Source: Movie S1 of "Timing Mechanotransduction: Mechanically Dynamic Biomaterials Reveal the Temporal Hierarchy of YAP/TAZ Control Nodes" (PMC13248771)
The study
The authors make polyacrylamide hydrogels carrying RGD adhesive peptides and disulfide crosslinks. Adding 1 mM glutathione cuts the crosslinks, so the gel softens while cells stay attached. They use the gels to follow how cells respond to falling substrate stiffness.

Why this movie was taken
To follow the actin cytoskeleton and cell shape live during softening. A WI38 human fibroblast sits on a gel of about 12 kPa at the start; by the authors' measurements such gels reach about 2.5 kPa after 60 min of glutathione and about 1.2 kPa after 2 h. Red is taken to be F-actin (SPY650-FastAct live probe) and blue the nucleus (Hoechst); the colours are inferred from the methods. Single panel, confocal, 63x oil objective. At each time point a 20 µm stack of 26 planes was acquired after autofocus, followed by a 30 s pause; how planes were combined, the exact frame interval and the scale are not given. No clock is printed.

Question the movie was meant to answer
Do the actin cytoskeleton and the shape of an adherent cell change as its substrate softens, and if so when and how?

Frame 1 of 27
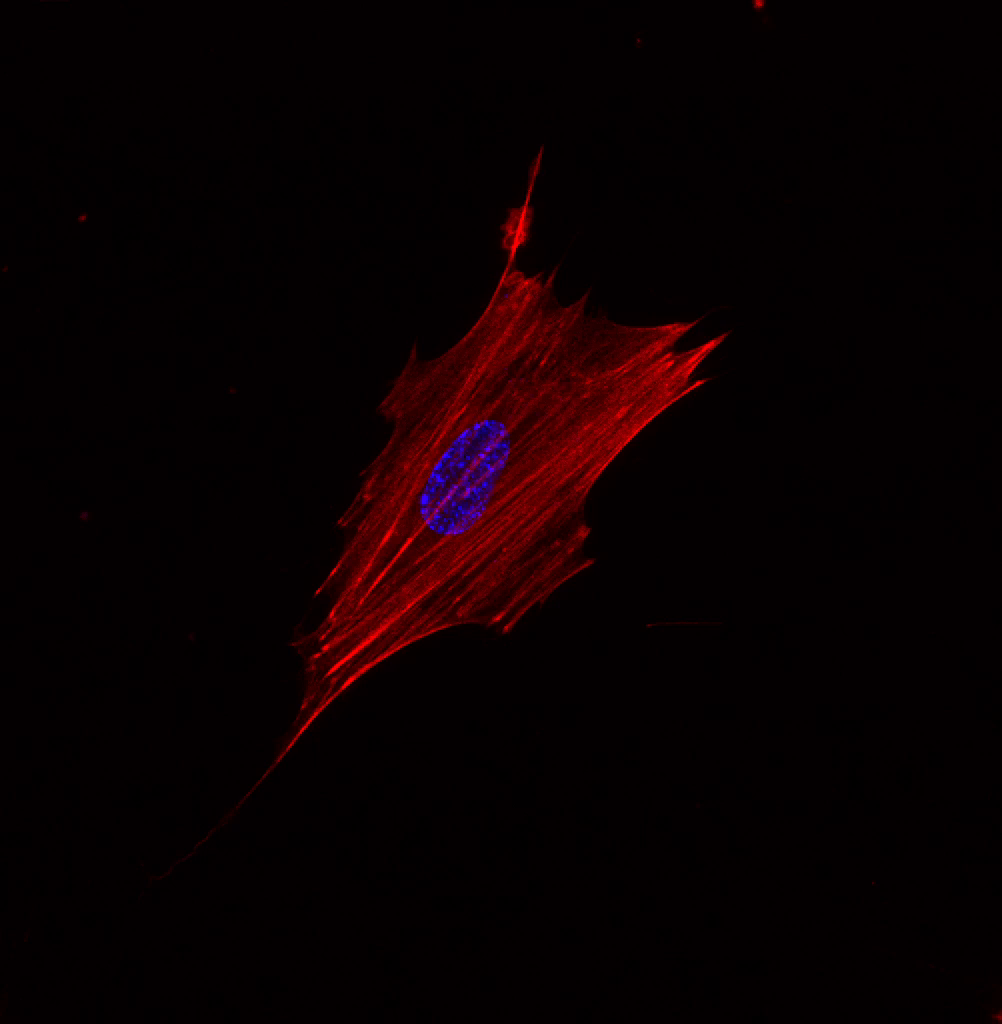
This fibroblast is a contractile cell under tension. Myosin II pulls on bundled actin filaments (stress fibres), whose ends are anchored through integrin adhesions to the RGD peptides in the gel. In fibroblasts generally, a stiff substrate resists that pull, and the resisted force strengthens adhesions, keeps RhoA and formin activity high and stabilises the bundles. Glutathione will cut the disulfide crosslinks and lower the resistance while leaving the ligand in place, so the experiment asks whether the cell then dismantles its fibres, retracts, or holds its shape, and how quickly.

At present the cell looks well spread and mechanically engaged. The F-actin probe shows dense, nearly parallel stress fibres running along the long axis, many ending in bright tips at pointed corners of the margin, where adhesions probably sit, though no adhesion protein is labelled. Between these corners the edge curves inward, as expected when contractile cortex and edge bundles are held at discrete anchors. A long, thin process trails from one end and a shorter one projects from the other. The Hoechst-stained nucleus is a smooth oval roughly aligned with the fibres, and a few bundles overlie it in the image, consistent with a perinuclear actin cap, although their height cannot be judged here.

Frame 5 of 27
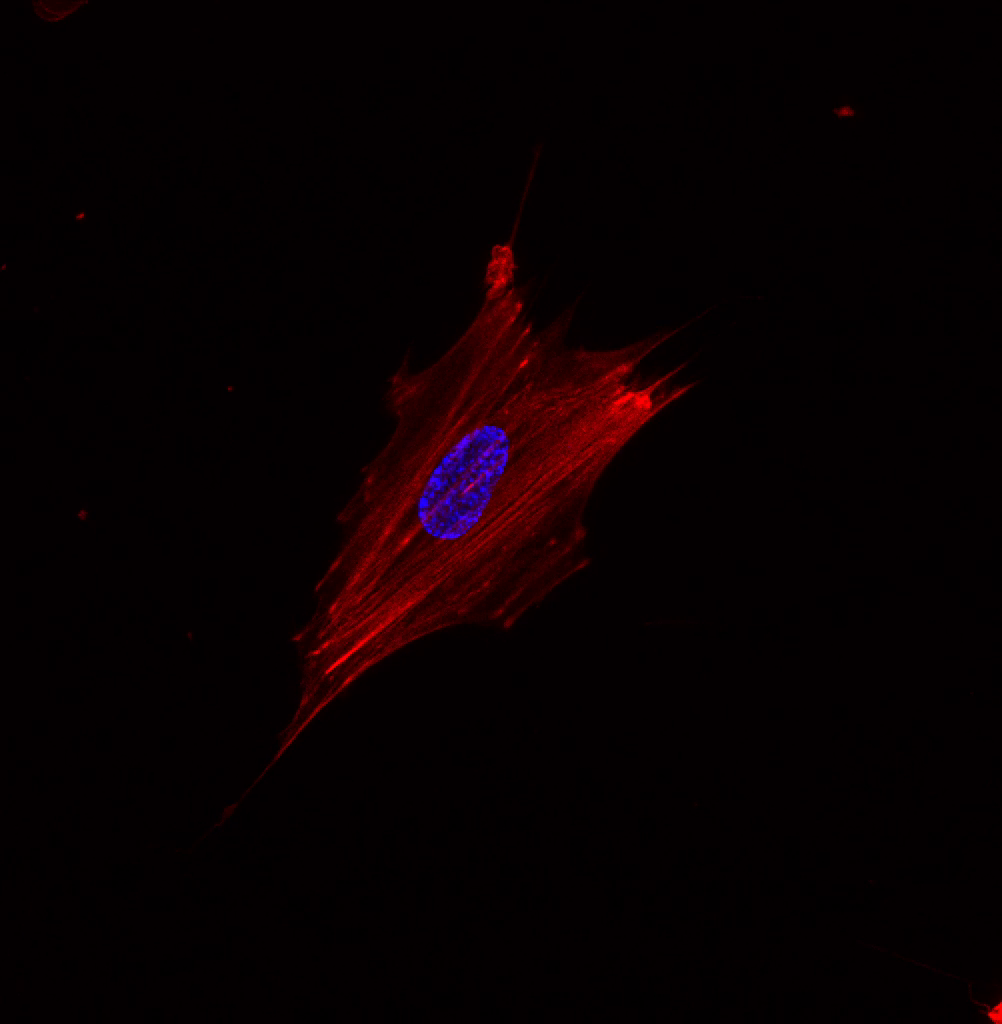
The fibroblast has begun to withdraw its broad, many-cornered end, while its opposite flanks largely hold. The withdrawing margin leaves thin, actin-poor strands reaching outward, which look like retraction fibres: membrane still tethered at old attachment sites after the cortex has pulled back. The likely cause is myosin tension outlasting the adhesions' hold as the gel yields, although ordinary fibroblast retraction could look similar and this movie has no untreated control.

Stress fibres are losing definition along much of the body, and the flank bundles dim progressively. By contrast, F-actin gathers into a dense patch behind one retracting corner in the latest frame. That is probably bundles recoiling and bunching, and it argues against bleaching as the whole explanation, though focal plane may contribute to the blur. The F-actin-rich swelling on the shorter process slides steadily toward the body, and both processes thin. The nucleus keeps its oval shape and position, so the early response is mainly peripheral.

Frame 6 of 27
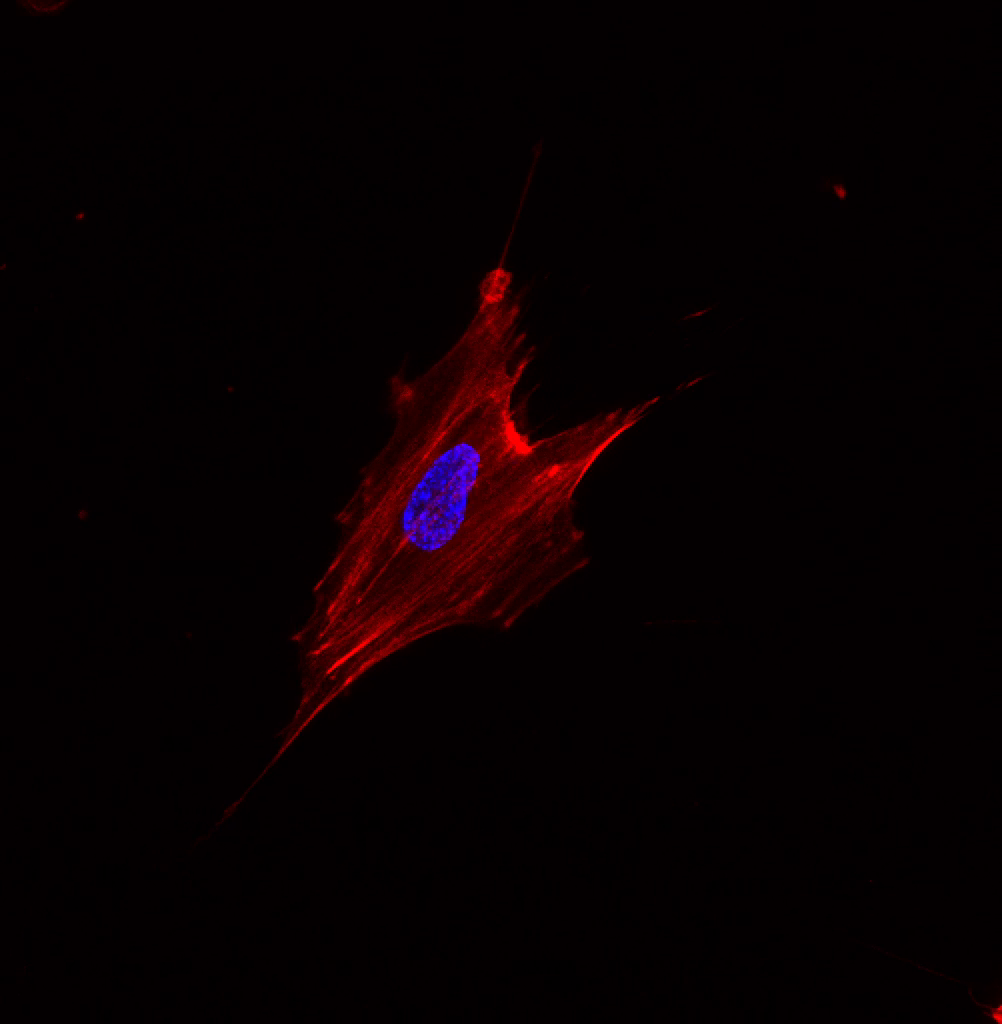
The fibroblast's broad end has given way in one interval, much faster than its earlier creeping withdrawal: about 15% of the footprint goes at once. The margin between the shorter process and the remaining pointed corner has caved in to within about a nuclear width of the nucleus, and F-actin is now packed into a dense arc at the base of the notch. A sudden collapse under gradual softening suggests a threshold: as some anchors fail, load shifts to their neighbours until the group lets go and the prestressed network recoils. Actin-containing streaks remain along the old strands, so some adhesive contacts probably held while the cell body pulled away behind them.

The surviving corner is drawn into a narrow spike with a brighter edge bundle, probably carrying redistributed tension. The opposite end and flanks stay put, keeping their fibres. The nucleus, previously steady, has shifted away from the notch by about a fifth of its length, as expected if the still-anchored side now pulls unopposed, and is slightly indented on one side. Its outline also shrinks by nearly a fifth while Hoechst brightens in proportion, so the same DNA seems gathered under a smaller outline; the nucleus has probably become taller as the cell stretched over it went slack. The response is therefore no longer only peripheral.

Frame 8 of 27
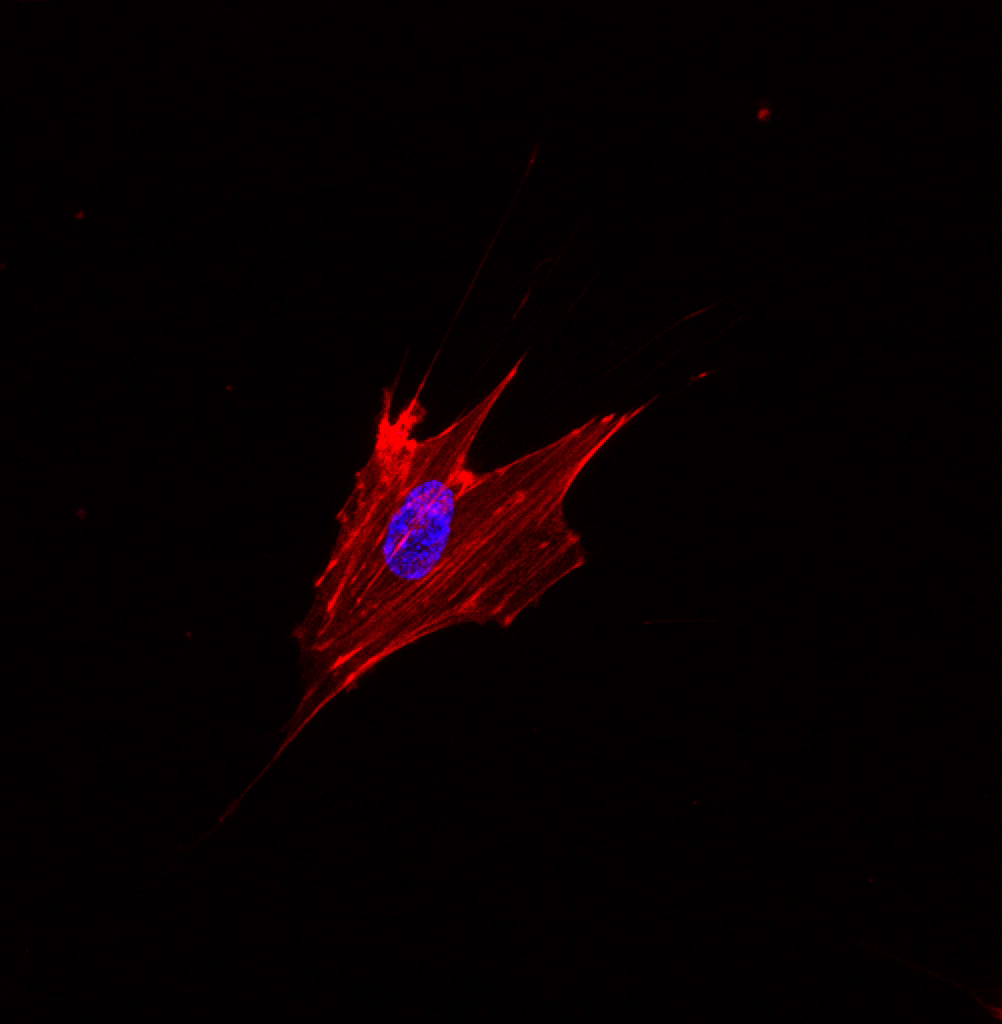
The fibroblast now loses the lobe that carried the shorter process, so its collapse proceeds region by region. The lobe recedes modestly at first, then recoils far toward the body in the latest interval, piling F-actin into a dense, ragged mass at its base. Rapid gathering of existing filaments and folded cortex explains this better than new polymerisation, though the probe cannot separate them. The process's distal tip stays put while its base retreats, drawing the process into a longer tether; its outer attachment evidently outlasts the anchors nearer the body. A small point on the old notch edge also holds and becomes a second spike.

The nucleus shifts further toward the still-anchored end and becomes shorter and rounder, probably as axial tension falls. The opposite end and flanks keep their position, and their stress fibres look sharper than before. The earlier blurring there was therefore at least partly reversible or focal, not steady disassembly.

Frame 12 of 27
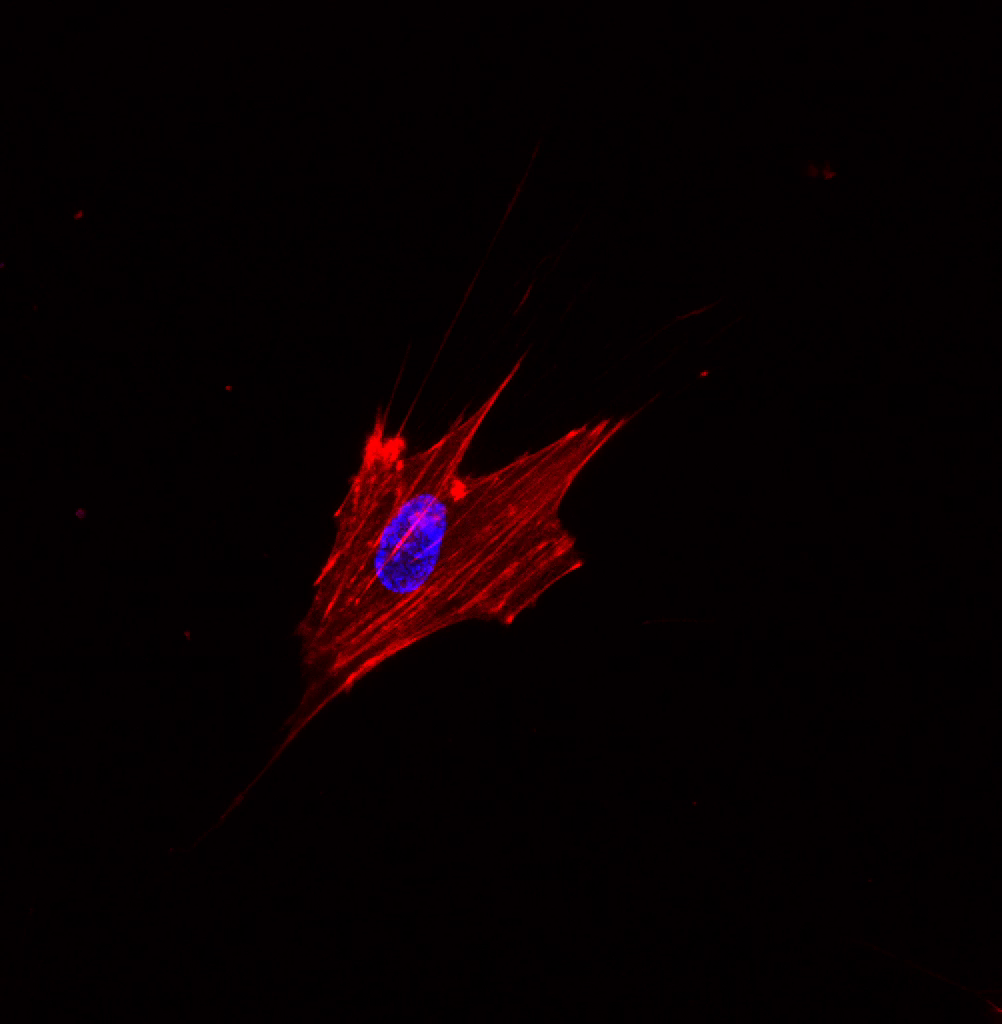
The fibroblast has paused its collapse and is reorganising around the anchors that remain. Both spikes, the pointed flank corners and the long trailing process keep nearly the same positions, and the footprint shrinks by only about 4%, so the surviving adhesions can apparently carry the load for now. This stepwise behaviour, rapid loss followed by a hold, fits a cell settling into a temporary force balance, although the gel's stiffness at this moment is unknown.

Inside that stable outline, F-actin continues to rearrange. The ragged mass left by the recoiled lobe shrinks and compacts, and the clump in the notch becomes rounder, probably through myosin-driven condensation with some filament disassembly. Stress fibres in the body brighten by about a tenth but stand out from their surroundings no more sharply than at the start of the pause; specks on the gel brighten too, so better focus may explain this and no re-tensioning need be assumed. The array is best described as kept rather than strengthened, with one bundle still crossing the nucleus toward the inner spike. The nucleus drifts slightly further from the collapsed side, more slowly than before, and keeps its outline, consistent with residual rebalancing of forces.

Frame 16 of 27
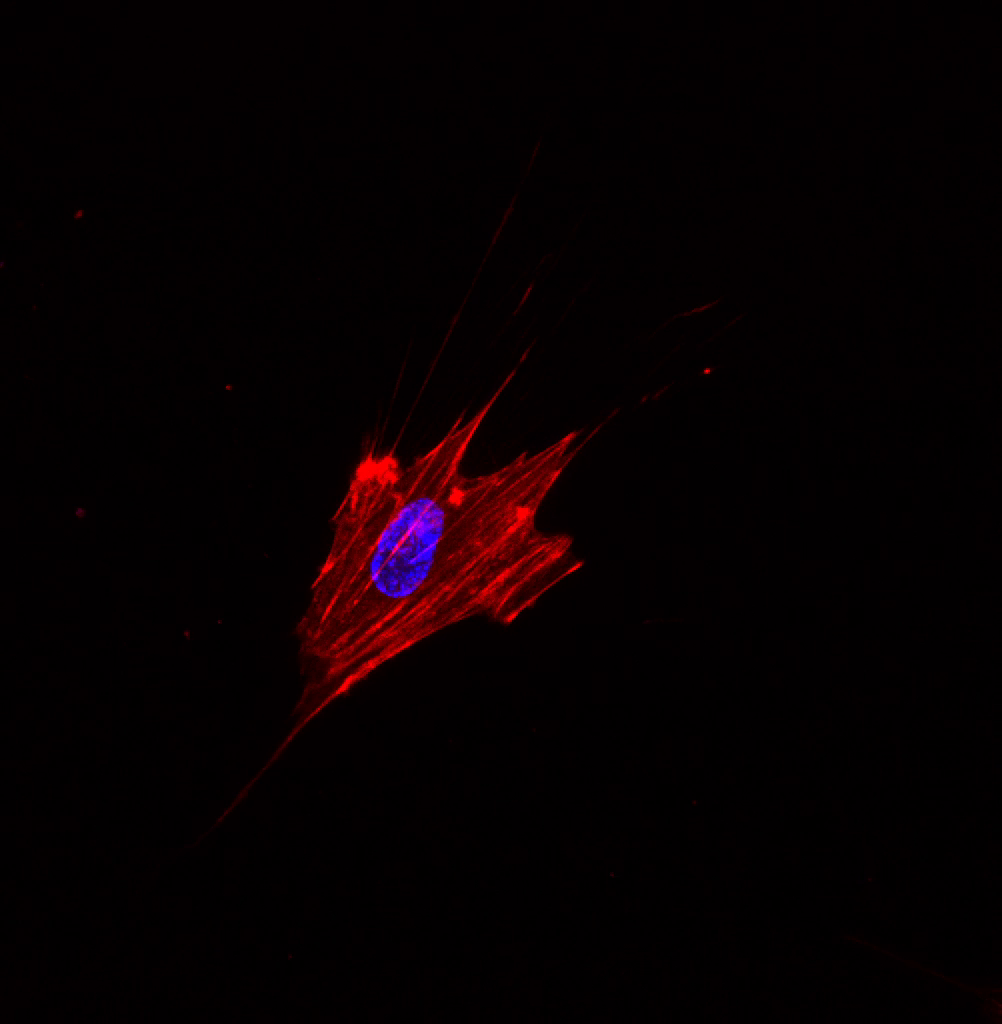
The fibroblast's pause ends at the outer corner, the large spike that had carried load since the first collapse. This corner creeps inward over several intervals, and its neighbouring concave margin deepens most in the last one, when a compact F-actin clump appears just behind that edge. The clump resembles those left by the earlier recoils, so local release and bunching of bundles is likely, though new actin assembly cannot be excluded. Thin strands and short actin streaks remain along the corner's former path, consistent with partial detachment that leaves the outermost contacts behind.

Failure here is gradual and confined, perhaps because the prestress has already fallen. The inner spike narrows while its far end stays attached, and the first ragged mass slides further toward the body. The flank points and trailing process hold, and long stress fibres still cross the body, so the cell shrinks its footprint without dismantling its contractile array. The nucleus barely moves and keeps its oval shape, suggesting that this release scarcely changes the forces on it.

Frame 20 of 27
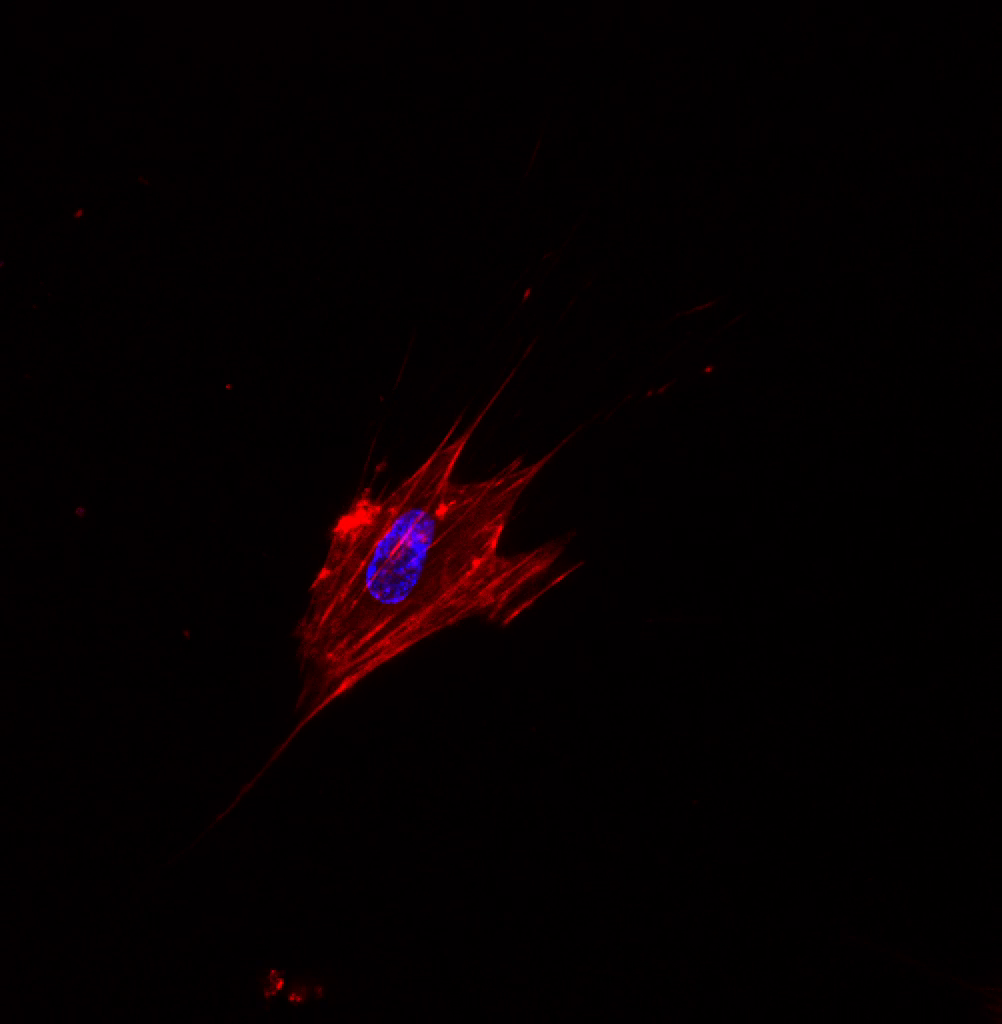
The fibroblast keeps shrinking by slow, continuous slippage rather than another sudden collapse. The outer corner creeps inward and the margin beside it deepens into a sharp notch. The neighbouring flank lobe thins into points whose tips stay put, so the cortex is probably being pulled in between adhesions that still hold. The clump behind that notch spreads into a brighter band along the edge, which favours redistribution of existing F-actin into a load-bearing edge bundle, though local assembly remains possible.

The long tether from the lost lobe also gives way: a small F-actin thickening travels along it toward the body while a faint distal remnant stays behind. It probably broke or thinned out and its proximal part recoiled, removing one more restraint as the ragged mass slides back beside the nucleus.

Central stress fibres look somewhat less distinct, but many persist. The nucleus drifts slightly away from the retracting side and, after holding its outline through the pause, loses about a seventh of it, narrowing more than it shortens while keeping its orientation. It may be growing taller as the cell above it slackens, or rolling about its long axis. Both probes also dim inside the cell in this interval, so part of the loss could be nucleus rising out of the imaged depth.

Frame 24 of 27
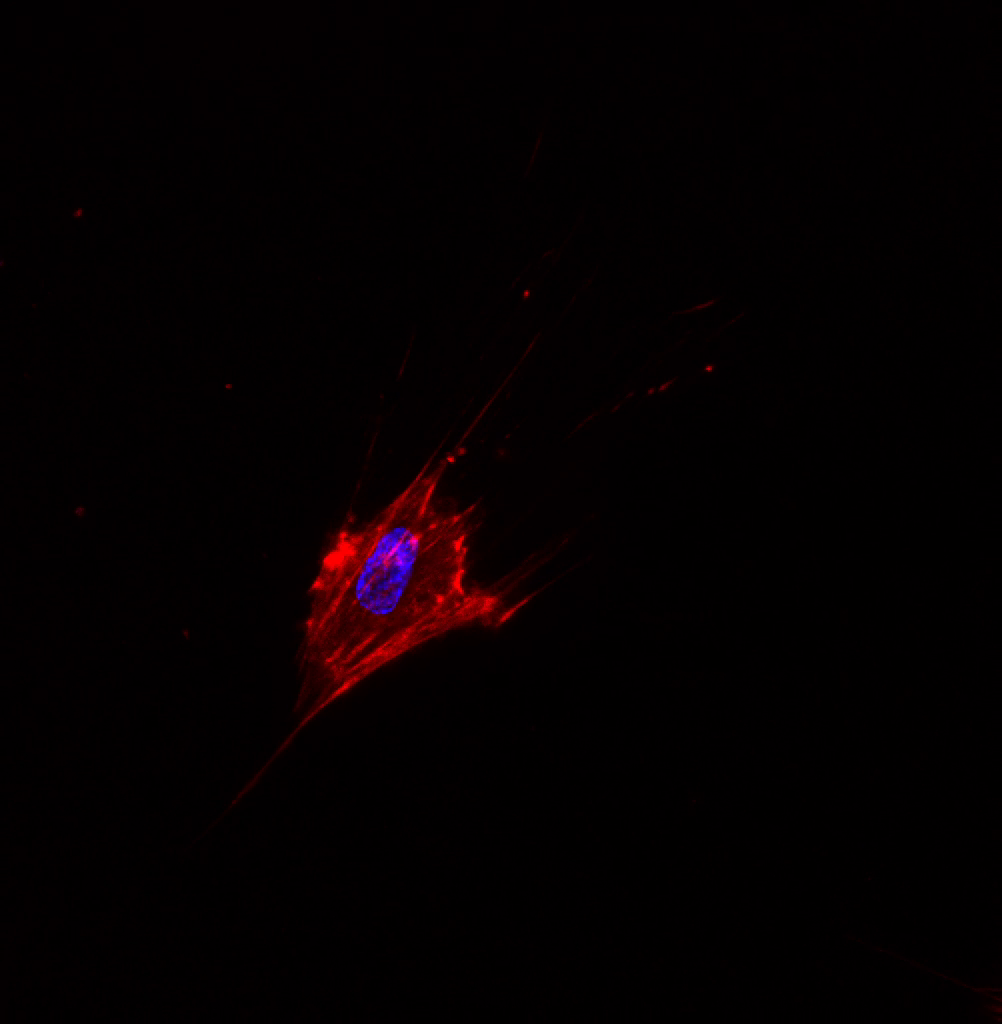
The fibroblast now loses its outer corner, drawing that side in toward the nucleus. The corner recedes first, its thin strand breaking into actin-rich beads and streaks that stay behind; afterwards the margin creeps. Actin gathers along the exposed edge, which turns bright and scalloped, probably through bunching of released bundles and contraction of the cortex between small remaining contacts. In the latest frame small rounded bulges with faint actin rims swell from this margin beside the inner spike. They look like blebs, which in other cells form when cytoplasmic pressure from a contractile cortex pushes out membrane where cortex is torn or detached (PMC3989058), and would mean the released side is still contracting. The flank lobe also shortens to a blunt stub, leaving its outer streaks in place.

Long bundles between the nucleus and the lost corner give way to diffuse signal and puncta, whereas those along the opposite flank persist. Disassembly after local loss of tension is plausible, so the earlier view that the contractile array survives now holds only for the still-anchored regions. The inner spike's base slides inward while its far strand holds.

The nucleus moves further toward the trailing end and loses about another sixth of its outline, perhaps from reduced flattening, although height is not visible. The trailing process dims distally, but its base holds.

